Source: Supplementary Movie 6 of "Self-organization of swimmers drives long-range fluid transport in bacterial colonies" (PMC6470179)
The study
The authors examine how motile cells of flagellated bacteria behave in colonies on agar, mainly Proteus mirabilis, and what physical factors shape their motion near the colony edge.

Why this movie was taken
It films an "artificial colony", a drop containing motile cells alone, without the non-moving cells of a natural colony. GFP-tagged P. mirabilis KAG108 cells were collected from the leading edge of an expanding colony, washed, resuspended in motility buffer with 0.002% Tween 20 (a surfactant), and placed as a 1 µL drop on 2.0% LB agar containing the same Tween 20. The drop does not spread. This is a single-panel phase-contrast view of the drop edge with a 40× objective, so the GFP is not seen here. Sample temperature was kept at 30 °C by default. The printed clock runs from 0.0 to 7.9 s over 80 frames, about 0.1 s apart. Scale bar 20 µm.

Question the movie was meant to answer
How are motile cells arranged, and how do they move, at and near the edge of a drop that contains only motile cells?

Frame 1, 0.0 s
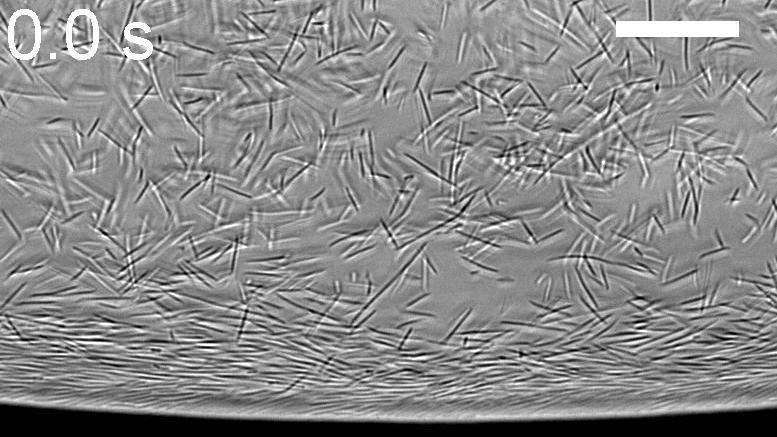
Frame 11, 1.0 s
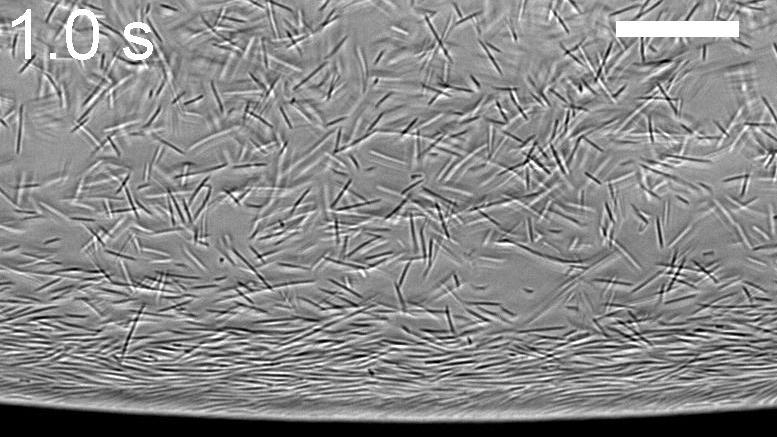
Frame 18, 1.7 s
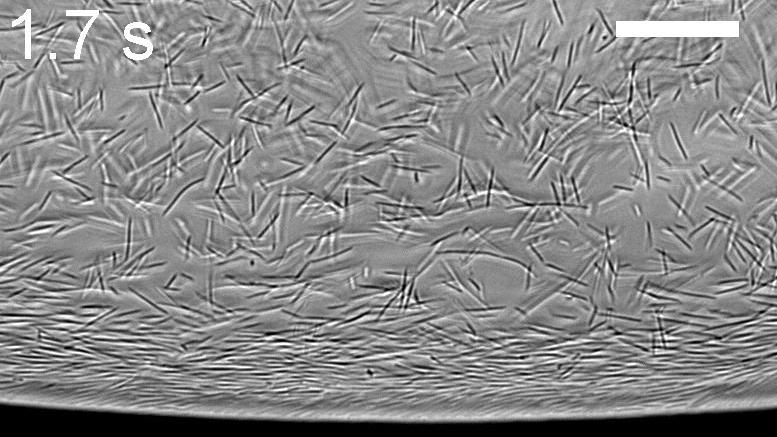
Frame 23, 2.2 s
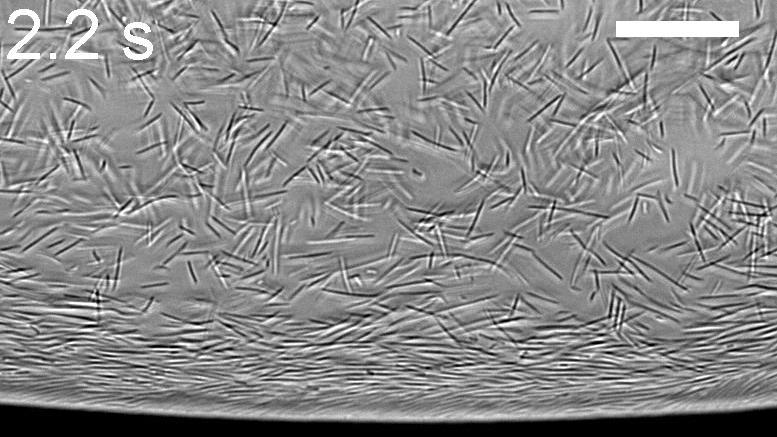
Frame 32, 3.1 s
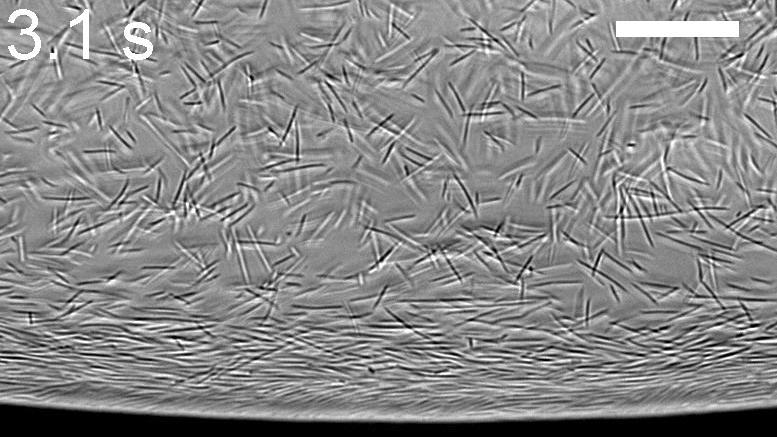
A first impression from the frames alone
Weak net motion in the band opposite to the rim stream: a possible second, counter-directed ring. Seen: the band's pattern is lost within 0.2 s and traffic runs both ways, but there is a faint mean shift opposite to the rim. By earlier tracking in the notes, roughly 60% of trackable edge-parallel rods at the inner fringe go against the rim. Inference: two adjacent opposed streams exist, the outer strongly polar, the inner only biased. They could arise if one layer is governed by the film edge and upper surface and the other by the agar side, or if the inner cells swim against fluid driven by the rim. This is the least obvious organisation in the movie and is easily missed by eye.

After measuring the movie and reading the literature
Weak backward drift behind the rim, already published
Just inside the one-way stream of bacteria at the drop's rim, cells swim both ways along the edge with a slight excess against the stream; it is weak in this movie, and it is the second of two "motile rings" that the source paper itself reports and plots.

At the edge of a drop of swimming Proteus mirabilis, cells in the outermost few micrometres all travel clockwise. The first reader suspected that the next band drifts weakly the other way. It does, but further in and more weakly than stated, and the source paper already makes this a central result. What causes it was not tested here.

I straightened the movie along its edge and matched small rod-shaped patches between frames. The rim runs at about 15-16 um/s, with 99% of patches agreeing. At 10-15 um traffic is balanced. At 15-40 um, 53-58% of moving patches go against the rim, by about 0.5-0.7 um/s on average; the majority holds in 19 of 20 depth-by-quarter cells. An independent spectrum gives the same sign in only 13 of 20. Simulated rods show that patch matching exaggerates imbalance, so the true share is probably 52-54%. Camera drift is excluded, but the bulk shows an opposite drift of equal size, so this clip alone is weak evidence.

Two of three other ring movies show the excess clearly. In the fluorescent drop, 63-72% of patches go against the rim, but at 30-60 um, mostly beyond the dense band; at 20-30 um the sign is the rim's. Among sparse tagged cells in a colony, 125 of 172 and 120 of 177 overlapping tracks go against it at 6-18 um, with no excess further in. In the unlabelled colony the two methods disagree. Smooth swimmers, which lack a polar rim, show no counter-band, though they lean counterclockwise near the edge.

The paper describes this pair: a clockwise outer ring and a two-way inner ring with weak counterclockwise bias of about 1.1-1.2. Fig. 2c plots the profile the reader asked for, and Fig. 2d and Suppl. Fig. 1B show the single-cell imbalance. Its beads show fluid running counter to the rim, and stopping the rim with light nearly removes the cell bias. On that evidence the inner majority goes with the rim-driven fluid, not against it.

Whether cells choose that heading or are partly carried is open. The main movie shows nearly equal speeds both ways, against strong carriage. But counter-rim cells look 1.6-4.4 um/s faster in the fluorescent drop and 1.5-2.7 um/s faster in the colony, and I ran no control for speed differences. The authors offer a downstream bias only tentatively. The finding is real in kind, weak here, and published.

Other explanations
1. Cells carried by counterclockwise fluid. Would make counter-rim cells faster by twice the flow, up to about 15 um/s at 7.4 um/s. Against: the main movie differs by about 1 um/s or less, and Fig. 2d distributions overlap. For some of it: in S7 the spectrum gives counter-rim cells faster by 1.6-4.4 um/s at 35-55 um, and in S1 by 1.5-2.7 um/s at 35-50 um. I did not run a synthetic control for speed differences, so this test is blunt. Sole cause about 15%; partial contribution quite possible.
2. Chance swirl in 8 s. For: opposite bulk drift of equal size, marginal spectrum. Against: 19 of 20 cells by patch matching, S7, S2 and the authors' longer data. About 20% for this movie alone; under 3% for the published phenomenon.
3. Camera drift, curvature or matching bias. Against: apex moves the wrong way by 0.2 um; unbiased synthetic rods return 0.50-0.52. Size is exaggerated, sign is not. Under 5%.
4. Separate layers at the agar and upper surfaces (the reader's option). No depth data; cannot be tested here. Paper gives rim about 1 um and inner ring 2-3 um high in colonies. Under 10%.

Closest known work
PMC6470179 (source paper, opened): nearest and only paper opened. Same movie, organism and effect, and it already did the velocity profile, tagged-cell and bead tests the reader proposed. Left as new: nothing beyond my numbers for this clip.
Known only through the source and its review file, not opened: Wioland 2013 and Lushi 2014, drops under about 100 um with two counter-rotating regions near the edge; per the source, without chirality bias or nematic two-way traffic.
Found by search, abstract openings only, not opened: PMC11929451, PMC6203773, PMC12541401 (confined bacteria); PMC4613199, PMC6881698 (tracer flow over swarms). None describes this ring pair in the part shown.

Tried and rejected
Strip correlation peak as a velocity: sticks at zero in two-way traffic. Longer lags in S7: acceptance 5-10% in the dense layer; lag 1 did not rescue 10-20 um. S7 rim-signed patch at 20-30 um as a third sub-layer: low acceptance, 2.7 s, halves differ (0.33/0.46; 0.39/0.55); not claimed, but counts against a uniform counter-band. Camera drift: rejected. The reader's 60%: likely inflation by tracking. Equal speeds as proof against advection: withdrawn, since S7 and S1 differ.

